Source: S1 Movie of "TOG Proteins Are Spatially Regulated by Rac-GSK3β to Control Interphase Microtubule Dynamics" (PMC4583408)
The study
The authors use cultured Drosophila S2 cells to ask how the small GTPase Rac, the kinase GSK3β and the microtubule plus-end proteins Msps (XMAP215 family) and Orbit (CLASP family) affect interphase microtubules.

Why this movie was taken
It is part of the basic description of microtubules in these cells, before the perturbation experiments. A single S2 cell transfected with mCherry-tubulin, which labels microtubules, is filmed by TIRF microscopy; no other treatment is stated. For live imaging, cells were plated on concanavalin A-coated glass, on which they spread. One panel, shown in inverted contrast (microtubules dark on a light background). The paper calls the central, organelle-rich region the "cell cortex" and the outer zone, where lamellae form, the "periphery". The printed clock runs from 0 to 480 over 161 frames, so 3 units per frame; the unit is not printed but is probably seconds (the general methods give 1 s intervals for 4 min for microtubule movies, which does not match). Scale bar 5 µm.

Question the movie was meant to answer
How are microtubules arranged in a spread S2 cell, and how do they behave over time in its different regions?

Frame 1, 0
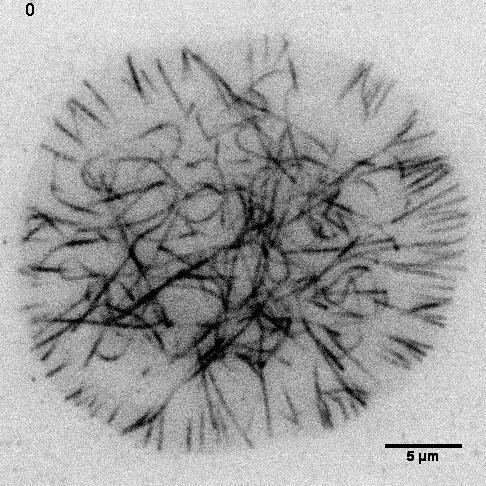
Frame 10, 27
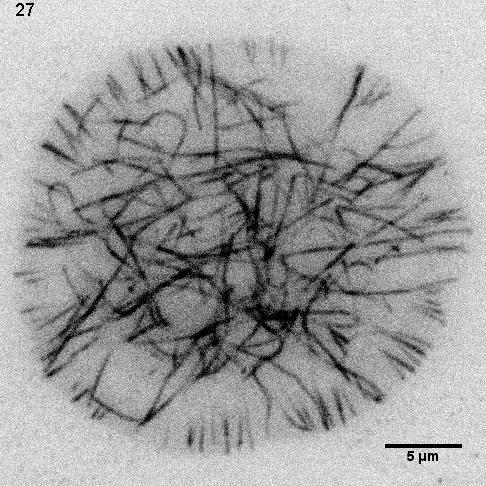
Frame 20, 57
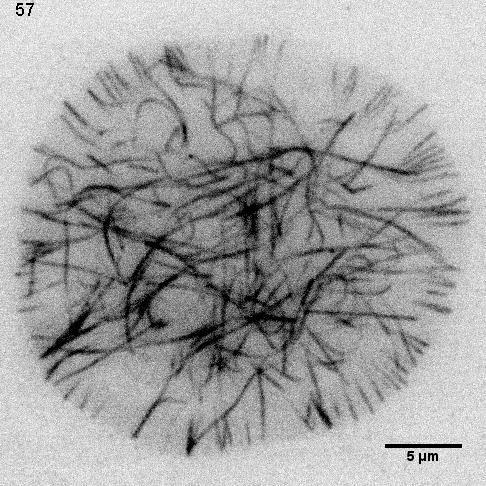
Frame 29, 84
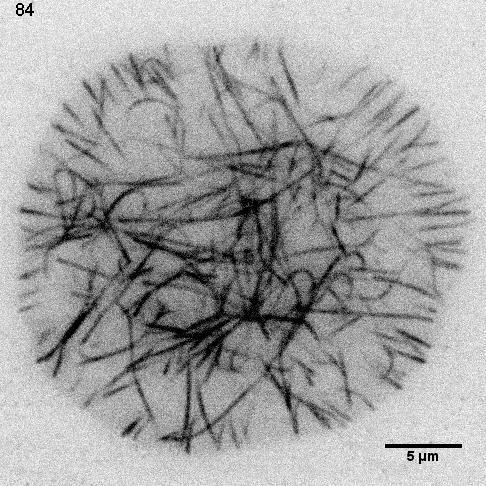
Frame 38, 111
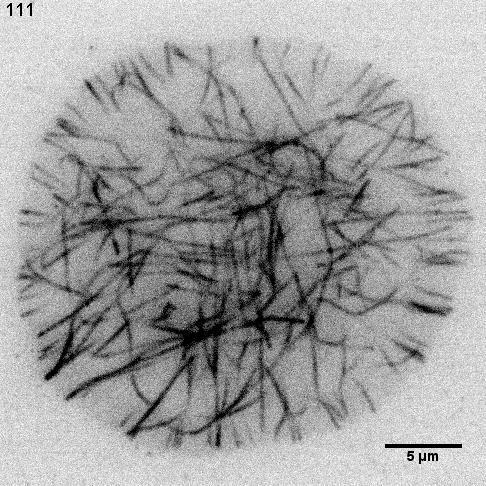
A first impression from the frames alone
A nearly round microtubule loop, roughly 3 µm across, keeps its place for about 80-90 clock units. Seen: an open arc or ring with a clear interior recurs at the same place in the sampled frames at clock 12, 27, 39, 54, 57, 66, 81, 84 and 96. It is most complete near 27-39, then becomes an arch whose right limb is thickened near 54-57. The notes do not describe it. Known: a free microtubule is stiff and a tight loop should spring open unless held, and most filaments here are replaced in about 20-25 units. Inference: the polymer is probably held around a round organelle or vacuole, pinned to the cortex, or renewed along a fixed curved path. A lasting loop in the otherwise straight, radial zone is an exception to the two-zone picture.

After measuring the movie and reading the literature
A brief loop of several bent microtubules
In one fly cell a ring about 2.5-3 µm across, nearly closed for only about 30 clock units (probably seconds), proves to be a bent microtubule closed off by others rather than one lasting ring; one similar loop was found in a second, mutant cell, and what bends them was not tested.

What would decide the cause could not be run here: marks on the microtubule lattice, motor depletion and a membrane marker. None of the loops was tested for cause, and no sliding speed was measured.

Microtubules are stiff, so a micron-sized ring in a cell needs a force to hold it. The first reader saw such a ring in the upper left of a spread S2 cell and proposed that it was lasting and held round an organelle, pinned, or renewed along a fixed path.

A strongly curved filament is there, once, in the one cell of this movie. It is visible in each frame from 1 to about 35, 2.4-3.1 µm across in frames 6-19, and neither duplicated frames nor drift explains it. But the ring is brief and composite. It is nearly closed only in frames 10-19, when 14-18 of 24 sectors carry tangential signal. Its floor is a separate microtubule that arrives at frames 9-10 and withdraws by 17-20. Its thick right side is overlap with a short piece and with another microtubule coming from the cell edge (by eye). The arch also moves outward by nearly 1 µm, although circle fits show this only to frame 13. The region is no more persistent than others, and seven other places gave higher ring scores, most of them uninspected. It lies 4-6 µm inside the margin, at the border of the central network, so it hardly breaks the paper's two-zone picture.

Was it wrapped round something? The interior is empty in frames 11-21 and its haze is slightly lower than in the nearest gaps, which favours an object. But other empty gaps are as dark, pieces of microtubule lie inside in frames 6-9 and 23-29, and one crosses in 39-47 while the right limb stays bent. I give this about 25%.

The best explanation, about 60%, is ordinary: a microtubule bent by force along its length against a transient attachment, then joined by neighbours. One of two other movies has a similar loop: in S3, a mutant cell, a hairpin becomes a teardrop, grows from 0.71 to 1.27 µm median radius and opens. The control S2 movie has arcs and hooks but no ring that I traced, so the loop is not repeated in a second control cell.

The source says central microtubules "often display a prominent curvature", citing this movie, without a loop. The nearest paper opened shows transiently pinned bends in LLC-PK1 cells, mostly lasting 20-40 s. What is left is small: one example of several filaments using one bend in turn.

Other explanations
1. Wrapping round an organelle or vacuole, about 25%. FOR: interior empty in frames 11-21 (99th percentile 5-15 grey levels over background against annulus 95th percentile 51-81) and again in 31-35 (15-16); filaments share a contour; interior haze 87.3 is 3.5-9 grey levels below the three nearest clear gaps (90.8, 92.0, 96.3), about 7-15% of the signal above the outside level of 37.3, as mild exclusion would give. AGAINST: filaments or short pieces lie inside in frames 6-9 and 23-29, and one crosses at 39-47 while the right limb stays bent; several other empty gaps are as dark or darker (72.9-89 at similar radius), so the haze test is inconclusive. An organelle just above the TIRF layer, or one present only in frames 10-22, is not excluded.
2. Chance crossing of unrelated filaments, about 10% for the whole; correct for the closed bottom, which is a separate chord. Against it as a whole: the arch is continuous through frames 1-35.
3. One stable, intrinsically curved or damaged microtubule, about 5%: part of the arch may be one filament in frames 4-19, but ends retract and pieces are replaced.
4. Imaging artefact, below 1%.

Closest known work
Nearest: PMC4790857 (opened in passages). LLC-PK1 cells: bends form when segments are driven into transient pinning points and relax later. Same: micron-scale bends of interphase microtubules, transient, relaxing. Different: mammalian centrosomal array, oxbow bends rather than nearly closed rings, no second filament following the bend in the passages read. PMC4583408 (source, opened): notes curvature, no loop. PMC4739764 (opened in passages): kinesin-1 and cortical dynein act on microtubules in S2 cells and neurons; no loops in the passages read. Abstract openings only: PMC9719553 (strong bending after tip pinning in gliding assays), PMC12056559 (simulated pinned filaments bend and rotate), PMC4379470 (teardrop bundles formed in flow without motors). LEFT AS NEW: one example, in one S2 cell, of several filaments occupying one bend in succession.

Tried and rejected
Ring-detector ranking cannot alone separate loops from crossings. It was not run on S2 or S3. Circle fits after frame 20 locked to other filaments or search limits, and frames 1-3 share a fallback value; not used. Polar kymograph was too mixed for sliding speeds. Haze-exclusion test inconclusive. Cell-edge threshold includes outside haze, used only as an upper value. A check failed (missing library). Searches returned no S2-cell loop paper. All 40 tool calls were used, so no further test could be added.

